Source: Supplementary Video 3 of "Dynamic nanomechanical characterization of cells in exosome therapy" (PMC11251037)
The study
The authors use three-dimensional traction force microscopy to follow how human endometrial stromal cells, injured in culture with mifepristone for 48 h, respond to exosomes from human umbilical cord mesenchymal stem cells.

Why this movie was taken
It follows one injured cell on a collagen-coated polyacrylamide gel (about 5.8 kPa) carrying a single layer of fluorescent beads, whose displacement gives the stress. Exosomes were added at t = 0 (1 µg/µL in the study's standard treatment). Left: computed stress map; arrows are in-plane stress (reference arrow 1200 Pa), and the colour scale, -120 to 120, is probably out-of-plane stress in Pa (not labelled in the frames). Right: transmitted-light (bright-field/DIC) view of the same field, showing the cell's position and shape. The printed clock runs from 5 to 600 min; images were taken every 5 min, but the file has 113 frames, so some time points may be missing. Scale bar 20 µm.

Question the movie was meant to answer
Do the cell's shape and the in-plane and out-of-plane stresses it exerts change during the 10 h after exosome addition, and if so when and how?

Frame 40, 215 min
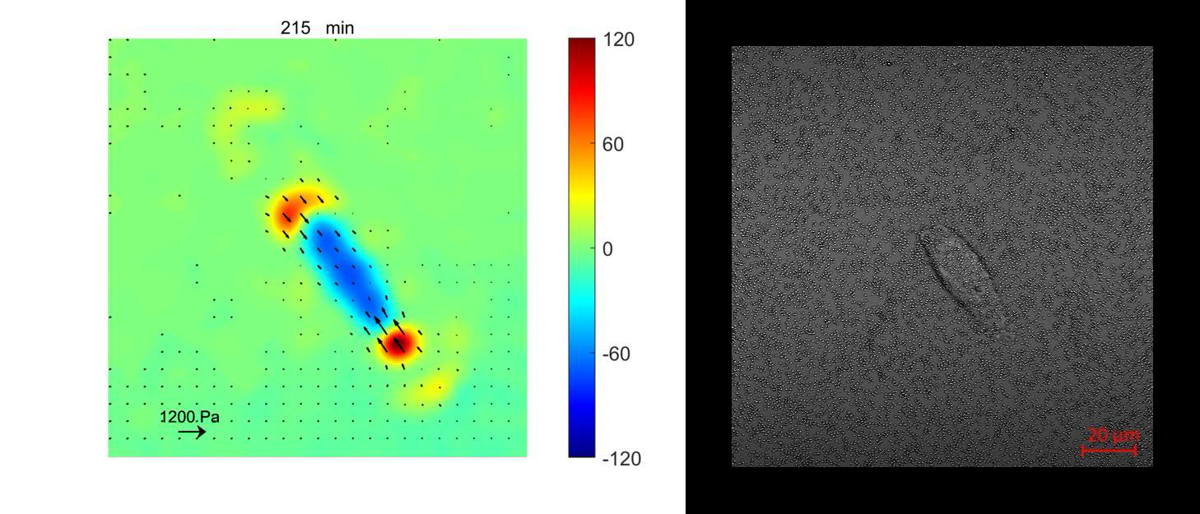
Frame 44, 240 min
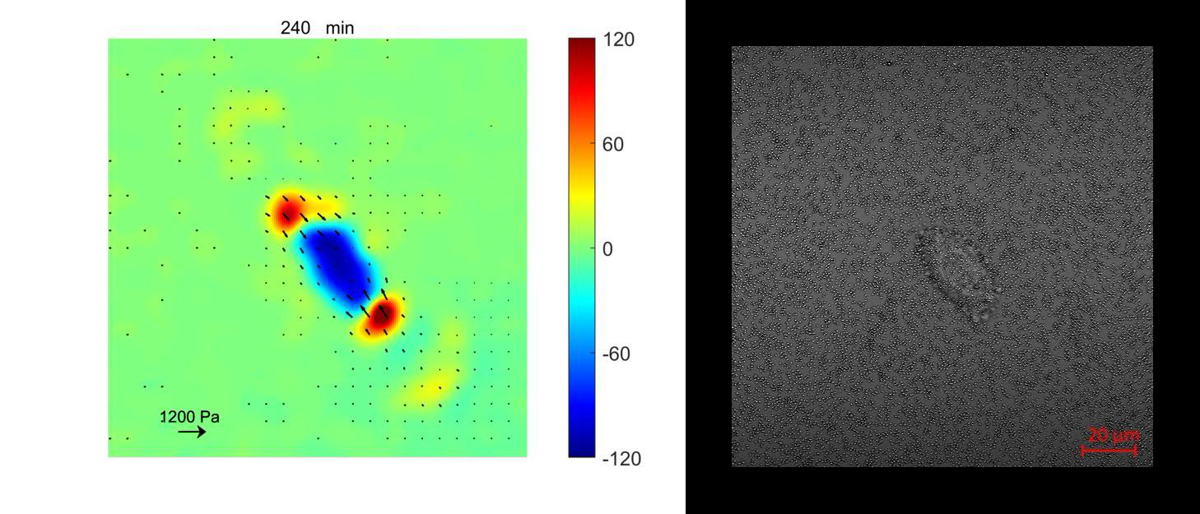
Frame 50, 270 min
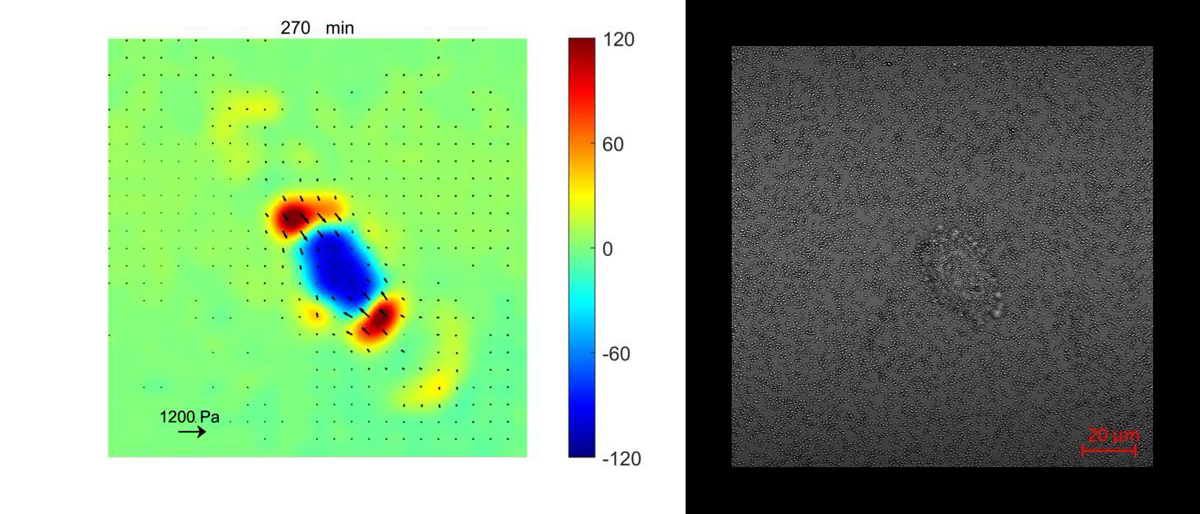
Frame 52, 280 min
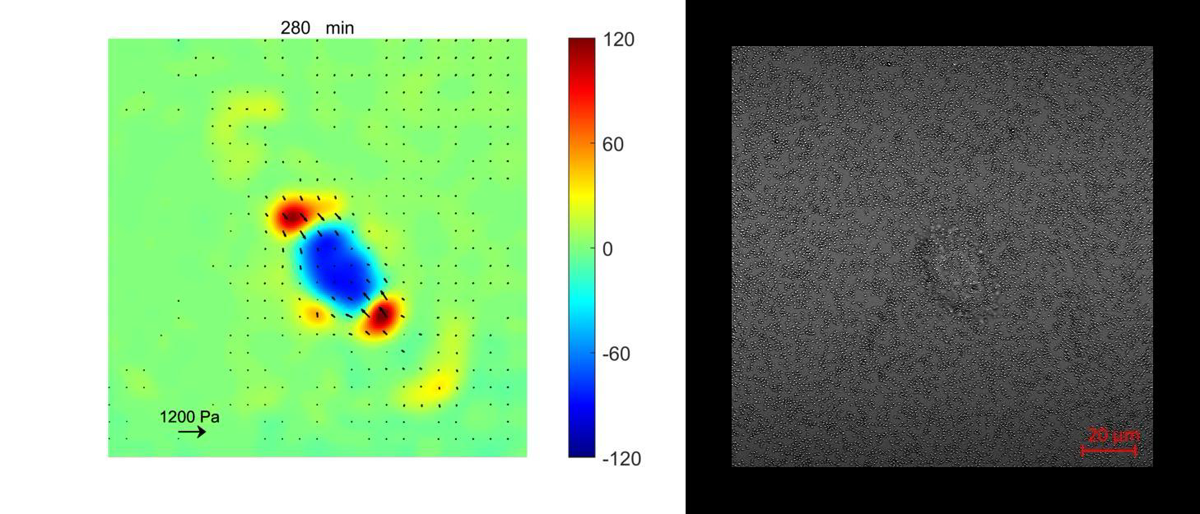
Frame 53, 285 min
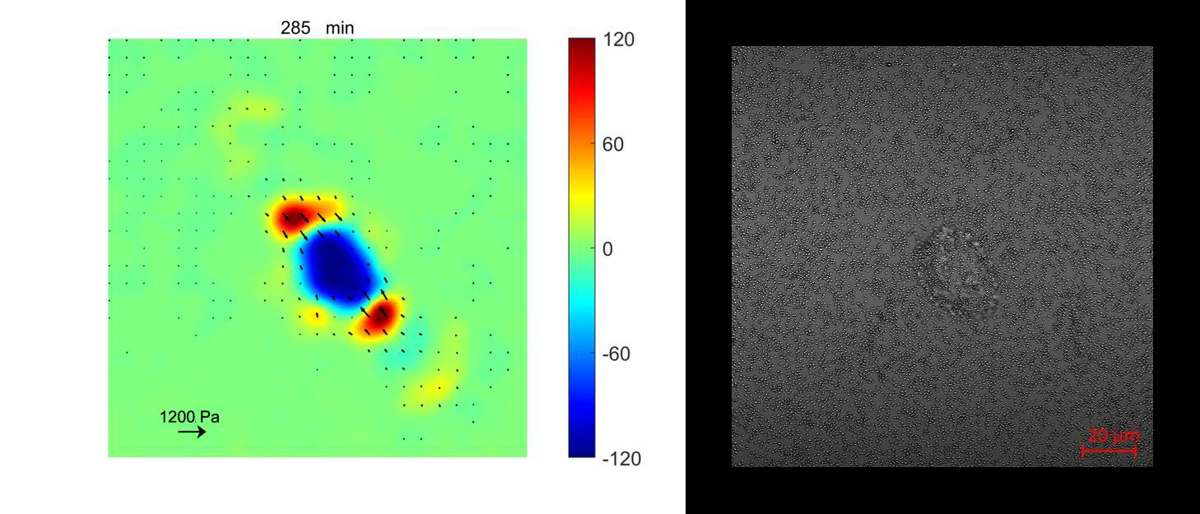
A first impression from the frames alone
Vertical and in-plane stress decouple, and their ratio reverses between the rounded and respread states. Seen: from 210 to 240 min downward body stress holds or deepens (about -95 to -110) and end lift is above +100, while in-plane arrows fall from near their peak to about 0.4-0.6 of the reference. After 375 min the reverse holds: in-plane arrows regain 0.7-0.8 while lift is only about +25 to +45. Inference: one scalar 'contractility' cannot describe both states. Cortical tension in a tall body and stress-fibre tension between distant adhesions may be separate regimes, so purely in-plane traction assays could score the tensest phase as a weak one.

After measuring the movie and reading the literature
Rounded cell pulls with more vertical force
In one injured cell, vertical force relative to sideways force was higher while it was rounded than after it spread again; the source paper already plots this and attributes it to the steeper angle at which a rounded cell pulls.

First, what could not be tested: cell height, the raw stress fields and myosin inhibition in this cell. The cause is therefore inferred, and everything measured here comes from one cell that rounded once and respread once.

The cell is a long spindle, shortens from about 180 min, is rounded from about 240 to 365 min, then spreads again. I decoded the colour map and measured arrows in all 113 frames. The ratio of vertical to in-plane force is at least 0.225 in 24 of 24 rounded frames and at most 0.132 in 41 of 41 respread frames. From late spindle to rounded, push rises from 45 to 60 nN and lift from 37 to 48 nN, while in-plane force falls from 434 to 314 nN. After respreading in-plane force is 556 nN and lift 15.5 nN. Other estimators keep the direction but change the size.

Several measurements limit the story. At about 222 min both components collapse together, and again near 375 min; frame-to-frame changes correlate positively in every phase. So the proportion changes, but the two do not run freely. In-plane force when rounded exceeds that of the first 100 min (247 nN). About half of the respread lift is a static background arc, and push and lift do not balance late in the movie.

Shape is the best-supported cause. In Video 2 the cell stays elongated and the ratio stays near 0.06 while force rises about 2.4-fold. Video 1 is a weaker control: force falls about 8-fold with strong correlation, but the ratio wanders from 0.095 to 0.195 afterwards. Neither movie contains a rounding cell, so repetition is untested. The ratio follows pole distance (Spearman -0.80), yet similar pole distances before and after give different ratios, so distance alone is not enough. A change in cortical tension remains possible.

The main result is in the source paper. Fig. 3d plots both components for a matching cell, the text gives the values, and Fig. 5b (7 cells) links the ratio to actin inclination. Fig. 5a (n = 7) shows rounded cells with higher in-plane force too, which speaks against a general in-plane loss on rounding. PMC3762859 gives the general rule that round cells may produce high normal-to-tangential deformation and that 2D methods err accordingly.

What may be left is that contractile moment is lowest when the cell is round. Much of that is shorter length. The paper's averaged in-plane stress stays level; my footprint areas do not explain the difference, so sparse arrows may exaggerate the fall. Raw fields from the authors' rounded cells would settle it.

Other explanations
1. Two tension regimes, cortex when rounded and stress fibres when spread (about 25%, may add to geometry). For: bright myosin IIA in rounded cells, short disordered stress fibres, fewer rounded cells with Y27632; pole distance does not explain the early/late difference. Against: both signals dip and recover together at 222 and 375 min. Not tested in this movie.
2. Optical effect or reconstruction error as the main cause (about 7%). For: only computed maps exist; static arcs; late vertical imbalance. Against: inverted microscope, so light need not cross the cell (inference); lift spots lie at the ends beside the body; push and lift are balanced when rounded; n = 7 cells in Fig. 5a.
3. Display or arrow-reading artefact for the ratio reversal (about 3%): colour bar and reference arrow constant, estimators agree in direction. Sparse arrows (one per 6.6 µm) could still under-sample compact spots in the rounded state, so the in-plane fall is less safe than the ratio.
4. Moment falls mainly because the poles are closer: distance 78 to 45 µm, moment/distance only 202 to 147 nN, which is above the first 100 min (118 nN). Largely accepted.

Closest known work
Nearest: PMC11251037 (source, opened): same time course, same geometric explanation, so the ratio reversal is not new.
PMC3762859 (passages opened): flat cells are geometrically constrained to low normal-to-tangential deformation, round cells may give high values, and 2D methods err with that ratio. General form of the first reader's warning; not a time course of a rounding cell.
PMC10579240 (passages opened): in-plane traction of slightly adherent cells tied to cortical tension under osmotic shock.
PMC10799850 (passages opened): shear and normal traction change differently in time in spreading T cells.
PMC3066163 (passages opened): normal traction comparable to in-plane in migrating fibroblasts; no rounding in passages read.
Left as possibly new: only the drop in contractile moment in the rounded phase, in one cell, largely a length effect.

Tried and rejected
Arrow parsing at the loosest threshold misread arrows over dark blue (frame 53 spike); redone at a stricter one. Texture segmentation of the bright-field panel found no cell even where one is visible, so no optical footprint is claimed. Area averaging as the reason Fig. 3d shows steady in-plane stress: not supported, since stress footprint is 2031 / 2474 / 2703 µm² before / rounded / respread and pushed area 949 / 901 / 1011 µm². Free decoupling: rejected, frame-to-frame changes stay positively correlated in every phase. One decoding run returned nothing.

